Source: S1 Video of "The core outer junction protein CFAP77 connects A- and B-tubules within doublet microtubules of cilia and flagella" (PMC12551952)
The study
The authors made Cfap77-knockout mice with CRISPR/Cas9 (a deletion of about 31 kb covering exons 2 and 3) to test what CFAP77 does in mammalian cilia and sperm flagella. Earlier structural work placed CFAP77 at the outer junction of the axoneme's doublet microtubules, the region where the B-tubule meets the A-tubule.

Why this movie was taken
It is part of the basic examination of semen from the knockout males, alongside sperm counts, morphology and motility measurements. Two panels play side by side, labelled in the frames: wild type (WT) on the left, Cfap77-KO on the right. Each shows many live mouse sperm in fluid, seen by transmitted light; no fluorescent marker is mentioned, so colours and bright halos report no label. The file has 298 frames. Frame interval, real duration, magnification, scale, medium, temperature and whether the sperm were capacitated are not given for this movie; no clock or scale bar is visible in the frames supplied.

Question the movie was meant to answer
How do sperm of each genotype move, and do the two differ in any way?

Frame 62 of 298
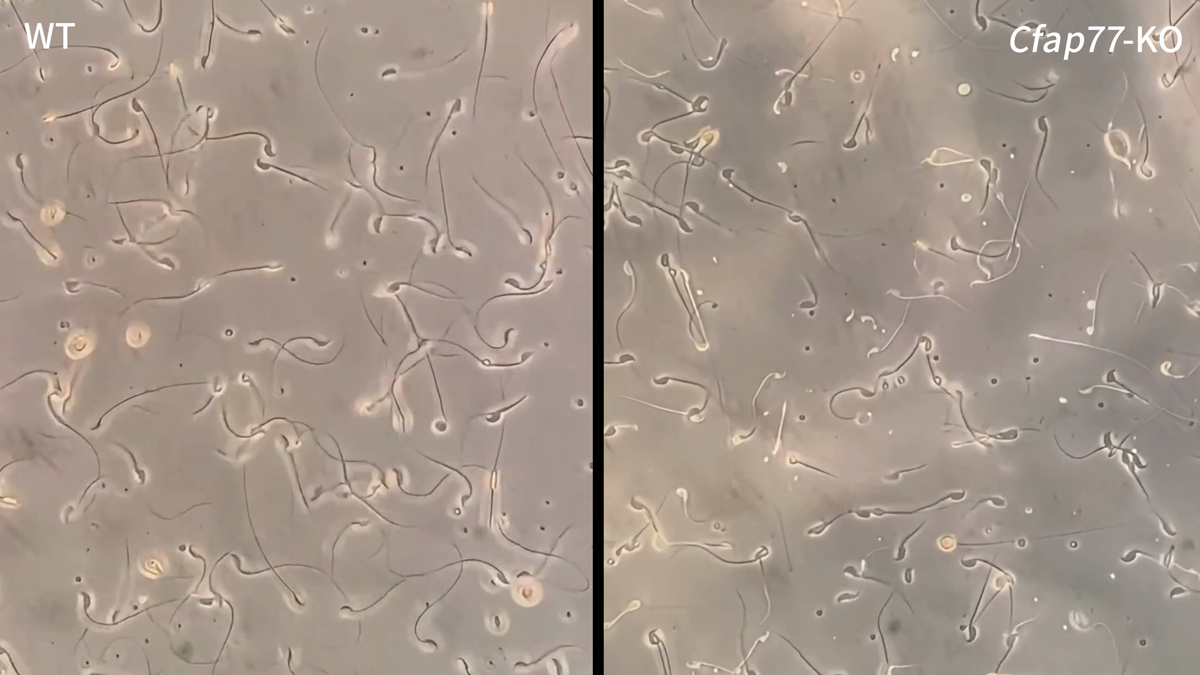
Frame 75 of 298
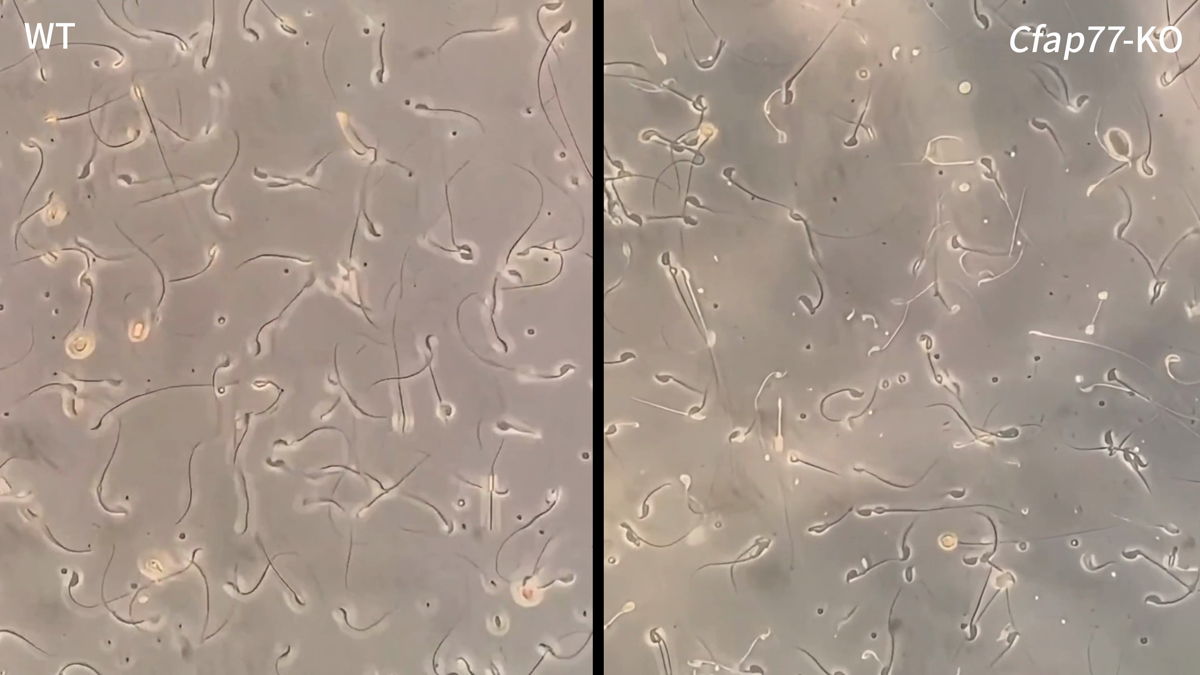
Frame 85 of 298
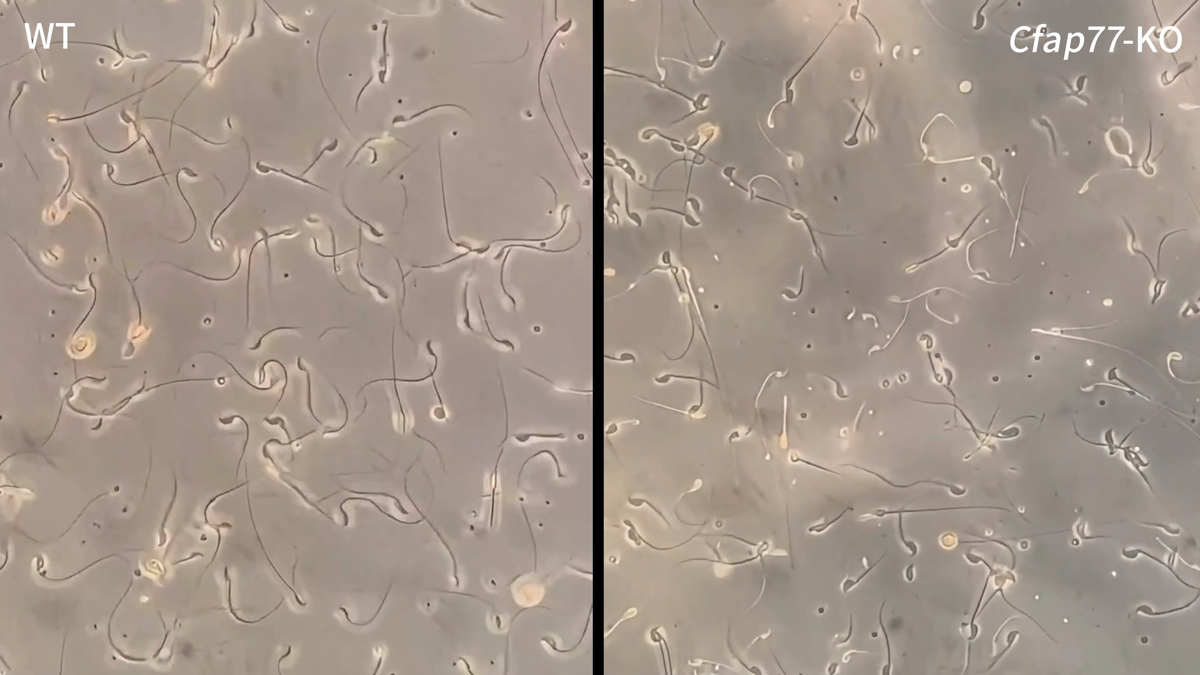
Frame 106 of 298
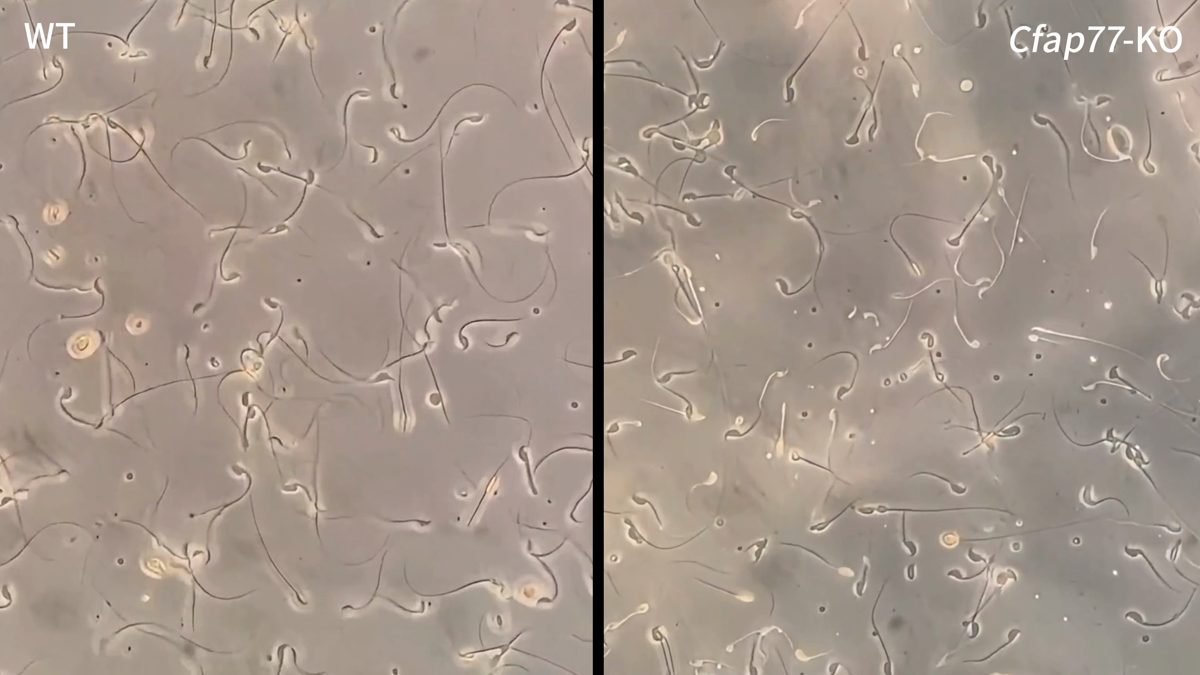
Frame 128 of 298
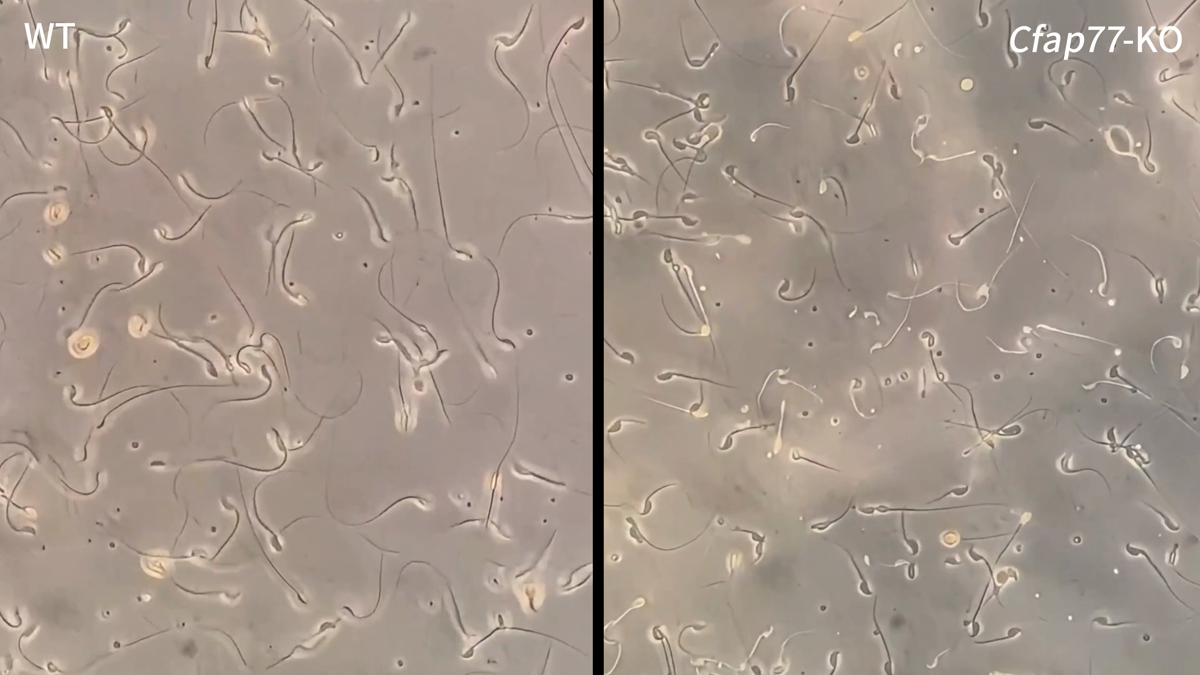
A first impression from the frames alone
A knockout flagellum changes shape, then stays in one bend for the rest of the movie. Seen: this cell takes up a wide arc at about frame 75 and keeps nearly that curve to frame 298, even while another sperm lies across it around frame 268. The summary treats it as a held bend, but the change from reshaping to fixed is the more informative part. Inference: it may record a beat failing during filming, through dyneins locked on one side, local structural damage or the tail sticking down. Established knowledge: a flagellum with inactive dyneins tends to relax unless rigor cross-bridges or adhesion hold it, so a lasting arc is not simply loss of power.

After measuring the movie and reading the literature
A knockout sperm tail stalls, restarts, then stops
In the film of sperm lacking CFAP77, one cell held near its head swings to and fro, stalls in a bend for about ten frames, swings twice more, then moves into a similar but deeper position and does not beat again in the remaining roughly 210 frames.

What cannot be tested comes first. No other movie exists, the wild-type panel is too crowded to score fairly, and nothing in the film reports adhesion, ATP, calcium or viability. The finding is one cell: 1 of 20 knockout positions and 0 of 18 wild-type positions showed a clear change from beating to fixed. It is not evidence of a genotype difference or of a mechanism.

The observation itself holds. One knockout sperm, held near its head, was followed through consecutive frames, so two cells have not been confused. Its head-end rod swings with a period of 6.2 frames until about frame 26. It then makes a one-way swing (time constant 6.6 frames), stalls for about ten frames, restarts with peaks at frames 52 and 60, and swings the same way again (time constant 8.1 frames). From about frame 85 to frame 298 there is no beat. The first reader missed the earlier stall and recovery.

The arc is not strictly fixed. The base angle averages -23 degrees in frames 96-196 and reaches about -46 later, with head and tail turning together. Curvature could not be measured reliably, so the keeping of shape is judged by eye. The two stalls lie on the same side but differ by about 16 degrees, which weakens the idea of one preferred locked state.

The reversible first stall, and the later turning of the arc with the head, favour a bend held within the cell over a tail glued along the glass. I put this at about 45%. Against it, another sperm touched the cell at both onsets, a neighbour's rhythm became irregular at about the same time as the first stall, and the tip lay beside an immobile particle for about 90 frames. Contact, sticking and loss of viability all remain open. Driving of the early oscillation by the neighbour was not tested; during the hold, coupling was not above chance.

The paper's Fig 2J plots more shake/silent knockout sperm and cites this video, but I found no description of the sequence. The nearest other paper opened, on Cfap97d1, shows asymmetric beating in sperm with unstable doublets and notes biased bending in Ttll9 mutants. Tetrahymena without CFAP77 beats more slowly with a similar waveform, and normal mouse sperm can stop. What remains new is only the order of events in one cell: beat, stall, beat, stop. It would justify a high-speed film of tethered sperm of both genotypes, not a conclusion.

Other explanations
1. Adhesion of midpiece, tail or tip (about 20%). For: the tail ends beside an immobile ring from about frames 110 to 200. Against: the bend was held by frame 85, the first stall reversed, and the arc later rotates away from the ring.
2. Contact or coupling with other sperm (about 20%). For: another sperm passes through at frames 22-29 and a bright head lies against the tail at frames 62-69, just before or during each swing. A neighbour about 38 px away has a similar early period and then longer, irregular dwells (onset gaps 6, then 10, 10, 11, 21, 17 frames). The early oscillation could be partly driven by that neighbour; this was not tested. Against: visitors are gone by about frame 90 and the arc remains; later tail jitter does not follow the neighbour beyond chance (largest |r| 0.28, null 95% 0.33), which limits but does not exclude weak coupling.
3. Cell death, energy loss, light damage or normal standstill after the acrosome reaction, leaving a passive curved tail (about 15%). For: ordinary sperm can stop (PMC11560130). Against: it recovered once; viability unmeasured.
4. Two cells confused at a crossing: excluded by consecutive frames.

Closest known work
PMC12551952 (source, opened): same movie; the shake/silent class contains this behaviour's end state. The time course is what is left.
Nearest other paper opened: PMC7444823 (Cfap97d1 knockout mouse). Same: mouse sperm with doublet loss, tethered, asymmetric and lower-frequency beat; it also describes Ttll9 knockout as giving biased anti-hook bending. Differs: other genes, no beat-to-fixed change in the passages read. I recall a stall in beating in Ttll9 knockouts, but searches did not return that paper and it was not opened; if right, the stall itself is known.
PMC10105768 (Tetrahymena CFAP77 knockout, opened): slower beat, waveform similar to wild type; no arrest in the passages read.
PMC11560130 (opened): acrosome-reacted mouse sperm stop, 65.9% immotile; not a mutant, no held bend in the passages read.
PMC13066092 (Tekt1 knockout, opened): faster beat, restricted amplitude.
PMC4354980 (opened) and PMC8159377 (opened): tethered normal mouse sperm; no stall in the passages read.
Left as new: the beat, stall, beat, stop order in 1 Cfap77-knockout cell.

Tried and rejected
Static-ridge map to count newly fixed tails: barely registers the known arc, so its negative means nothing. It shows about twice as much static structure in the knockout panel (roughly 11,400-12,500 against 4,100-6,200 px), confounded by debris, lettering and density.
Circle fits and beam-search traces: unstable; constancy of curvature is therefore by eye only.
First tail tracking before frame 66 locked on to the neighbour; redone with a restricted window.
Same-endpoint claim in my first draft: withdrawn, because tail angles differ by 16 deg and the rod detector was at its range edge.
Neighbour-driven jitter in the hold: not above chance.
Pro-hook or anti-hook direction: not assignable; the head end shows a rod and a bulge that may be two joined heads or one distorted head.

